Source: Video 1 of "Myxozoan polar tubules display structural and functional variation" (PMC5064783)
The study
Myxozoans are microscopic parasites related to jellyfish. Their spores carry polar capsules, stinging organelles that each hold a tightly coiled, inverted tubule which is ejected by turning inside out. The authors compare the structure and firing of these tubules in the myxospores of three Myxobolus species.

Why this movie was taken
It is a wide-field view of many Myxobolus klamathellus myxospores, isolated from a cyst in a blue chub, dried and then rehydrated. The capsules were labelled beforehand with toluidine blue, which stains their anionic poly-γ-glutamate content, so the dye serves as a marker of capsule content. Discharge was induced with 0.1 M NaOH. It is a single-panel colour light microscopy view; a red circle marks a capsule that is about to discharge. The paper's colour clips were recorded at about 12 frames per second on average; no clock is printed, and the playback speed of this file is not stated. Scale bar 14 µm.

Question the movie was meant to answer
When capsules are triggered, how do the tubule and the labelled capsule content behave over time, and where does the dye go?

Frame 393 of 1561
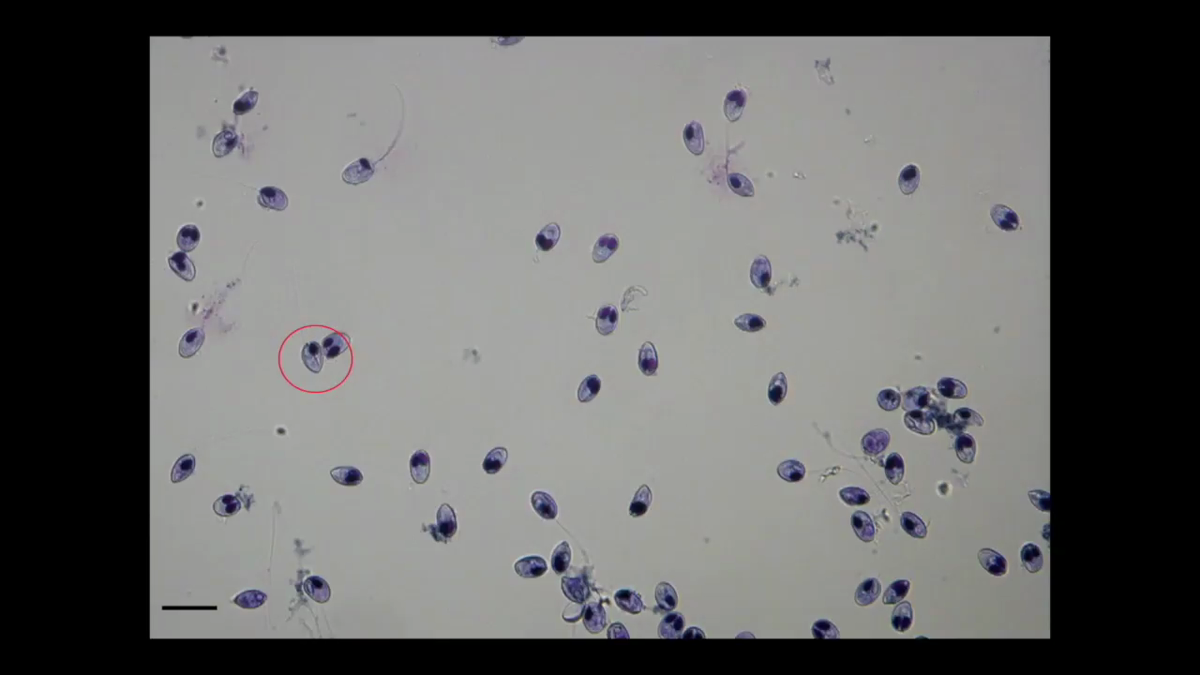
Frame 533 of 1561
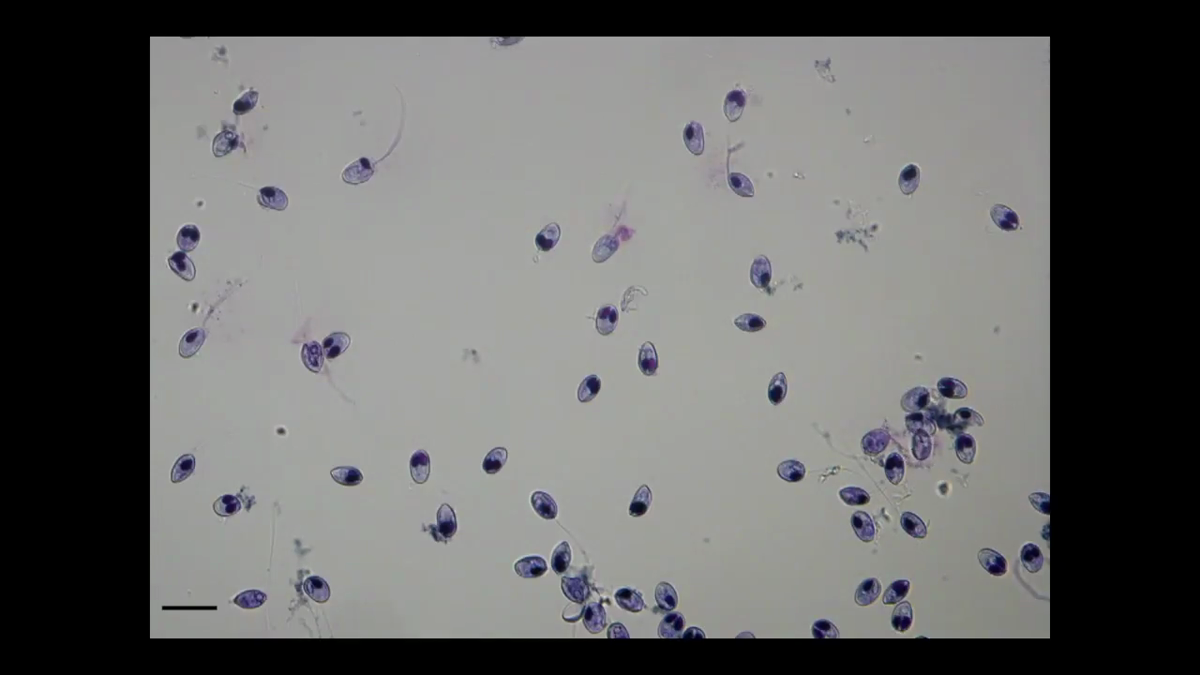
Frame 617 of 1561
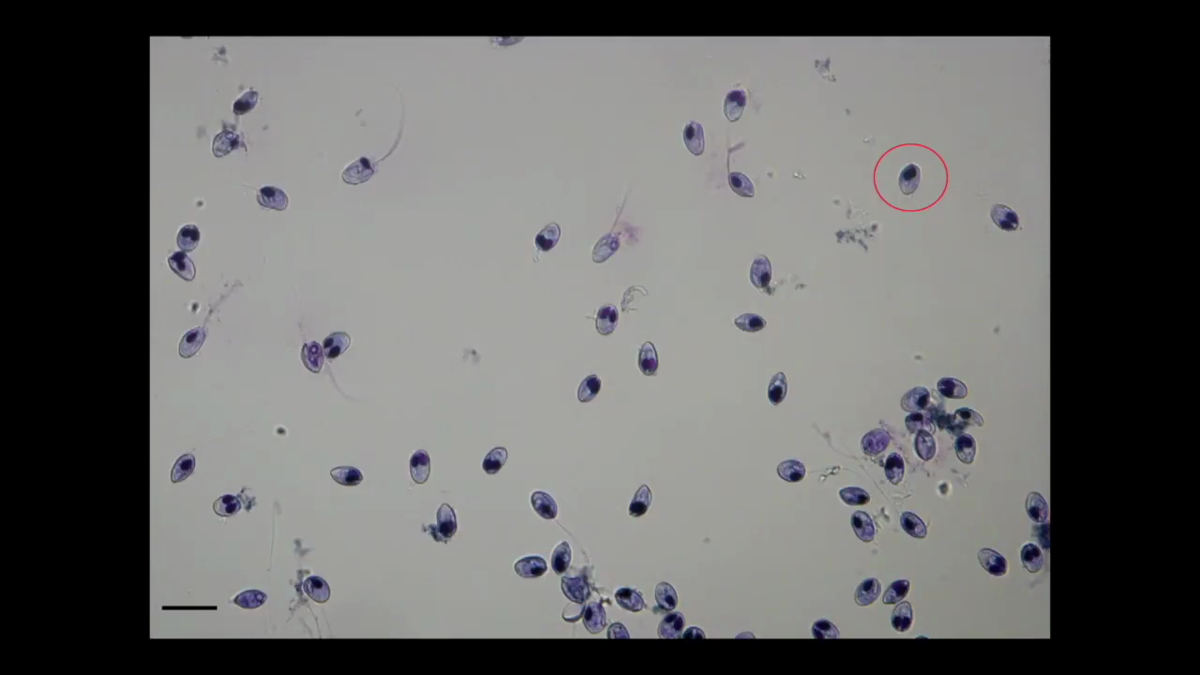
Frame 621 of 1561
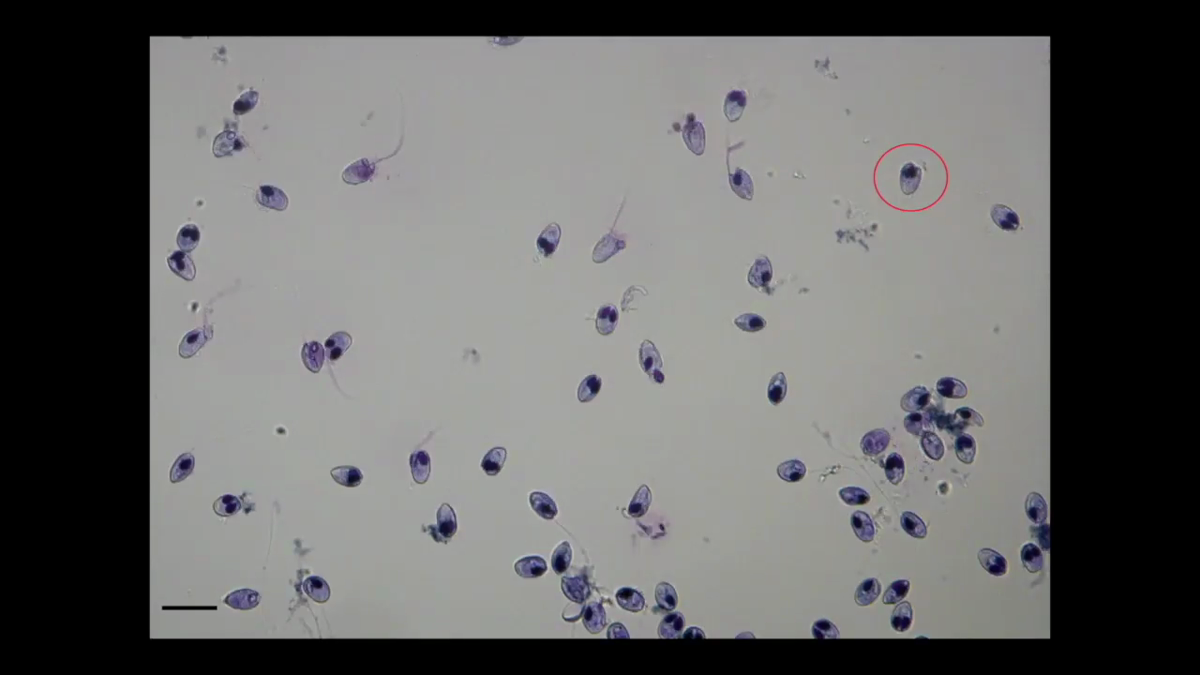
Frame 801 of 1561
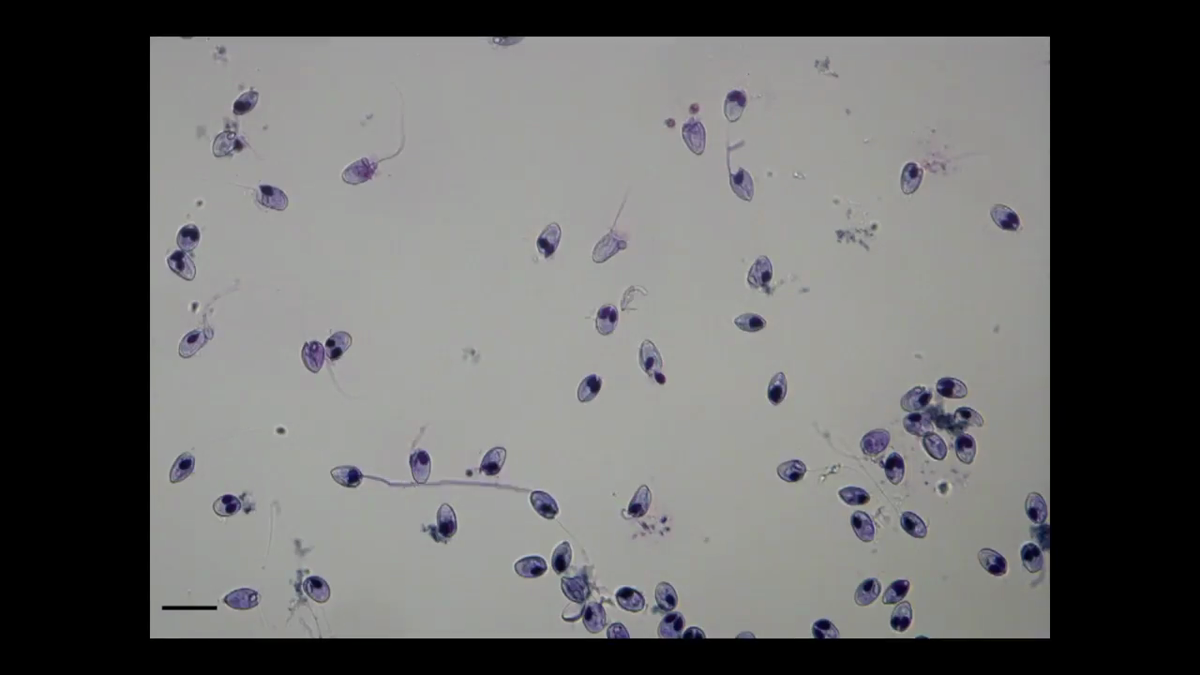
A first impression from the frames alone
Tubules reach full length, pause, leak from the near shaft, then shorten. Seen: in several independent events the tubule holds its full length for roughly 9-18 frames with no cloud. Stained content then appears along the near shaft rather than at the tip, and large length loss follows or coincides. Inference: the tubule is an elastic, pressurised tube that fails or opens near its base, and venting lets it recoil. The near-shaft site is unexpected if content is delivered through an open tip. The repeated pause suggests a built-in delay, such as slow wall permeation, matrix swelling or progressive opening of pores. NaOH weakening of the wall is an alternative.

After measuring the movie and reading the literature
Stinging thread extends, leaks near base, shrinks
In all seven firings examined the parasite's stinging thread released its stained contents through the half nearest the spore and then shrank, usually after a brief hold, which is the sequence the authors themselves measured, plotted and explained by side openings in the thread.

What cannot be tested comes first. The movie is too slow and coarse to show whether content leaves by pores or small tears, whether NaOH is needed, or what sets the delay. A milder trigger, high-speed recording and imaging of the wall during release are missing.

What is seen is solid. When a Myxobolus klamathellus capsule fires, the tubule turns inside out to full length, sheds stain from the half nearest the spore and shortens. This held in 7 of 7 firings. Five of seven held constant length over at least two distinct images. The upper right tubule stays at 248-249 px while basal stain appears; the lower left of centre one goes 182, 181, 148, 104, 73 px. The picture changes only about every six file frames, so the hold is one to three images.

The first reader's stated order, leak and then large shortening or both together, fits six of seven: leak first in three, same image in three. The event at 655 appears to lose about 5% of its length before any stain, though its tip touches another spore. I had suggested that the slack shaft straightens before the leak; measured, this is true in one of four and I withdraw it.

Site is species-specific in the few cases available. In the one M. shantungensis firing, off-axis stain rises just beyond mid-shaft, which also shows that the measurement can find release away from the base. In the one M. cerebralis firing no cloud is seen, and the authors report contraction with dye returning to the capsule. Videos 2 and 3 re-show two of the seven firings, so they add detail, not replication; they show several tufts along a continuous near shaft.

The source paper already reports all this. It gives three stages (0.07, 0.13 and 0.15 s), about 10% shortening with dye leaving 'through lateral openings in the proximal half', then rapid contraction to half length, plotted in Fig. 1b. Fig. 2 shows openings in a double spiral whose material is thicker proximally, and the text describes a sealed tip. Its Video 1 caption points out the same features, and it offers three explanations for the delay. Ceratonova shasta, fired by a similar method, released no dye.

So the observation is confirmed, and the elastic-tube idea is the authors' own. Failure near the base with venting as the cause of recoil is unlikely but not excluded, as is NaOH weakening. Side openings remain an inference joining dye movies to electron micrographs. Nothing new is left; interest is low.

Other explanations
1. Tear or wall failure near the base, with venting allowing recoil: about 0.07. For: in 3 of 7 leak comes first and in 3 of 7 with the first length loss. Against: multiple tufts along a continuous shaft (2 of 2 enlarged events), SEM openings, 655, and M. cerebralis. Small tears cannot be told from pores at this resolution.
2. NaOH weakening as main cause: about 0.07. For: every movie and the SEM used NaOH; no other trigger was tried. Against: the same trigger gives proximal release (M. klamathellus, 7 of 7), release just beyond mid-shaft (M. shantungensis, 1 of 1), none seen in M. cerebralis (1 of 1) and none reported in Ceratonova shasta. A species difference in wall chemistry could still give this pattern.
3. Sampling or display artefact: about 0.01. Repeated frames exaggerate the hold, but not site or direction.
4. What sets the delay (wall tension opening pores, blockage by the uneverted part, hydraulic resistance; all printed by the authors): cannot be separated here. Near-shaft straightness (arc/chord of first 70 px) went 1.037, 1.029, 1.023 before the cloud in 655, but changed in the same image as the leak in 322 (1.041 to 1.016) and 172 (1.108 to 1.016), and not at all in 799 (1.012, 1.012): straightening first in 1 of 4, so no support for the tension idea.

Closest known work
PMC5064783 (source, opened in full): nearest; same species, movie, sequence, release site, contraction, delay and elasticity. It differs only in explaining release by openings rather than failure. Nothing is left as new.
PMC5566210 (opened, passages): Ceratonova shasta, dye-loaded and NaOH-fired; tubule fills but releases no dye and shows no openings.
PMC4321713 (opened, passages): Cnidoin, an elastic protein in Hydra nematocyst walls and tubules; capsule recoil at discharge, not tubule shortening after firing.
PMC8684318 (not opened, search abstract only): venom-like compounds in C. shasta; content, not mechanics.

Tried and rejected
Pause length in file frames as real time: rejected, most frames repeat and playback speed is unstated. Videos 2 and 3 as replicates: rejected, same discharges enlarged. Straightening before the leak as a general feature: rejected (1 of 4); in 799 it was my visual impression and not confirmed by arc/chord. Tip release: q4 was 0-6 through the leak onset in six usable traces (12.6 once, in the collapsed 955 trace); 655's 5 and 799's 2-5 lie by neighbouring spores. Control for a non-proximal site: the first Video 4 trace failed at a detached valve; with hand-set ends q3 rose 6, 48, 149, 243 (frames 112, 132, 140, 150) while q2 did not rise (97, 113, 37, 62); q1-q2 are contaminated by spore and valve. So the method can find release beyond mid-shaft, but q4 did not rise steadily (39, 67, 38, 70), so it is not a test for tip release. Failed traces: 955 (112 px, replaced by 222), 322 from 337 and 655 from 670. Traced lengths (~45-69 µm, some clipped) are below the paper's mean of 93.0 ± 14.9 (SE) µm; not explained.

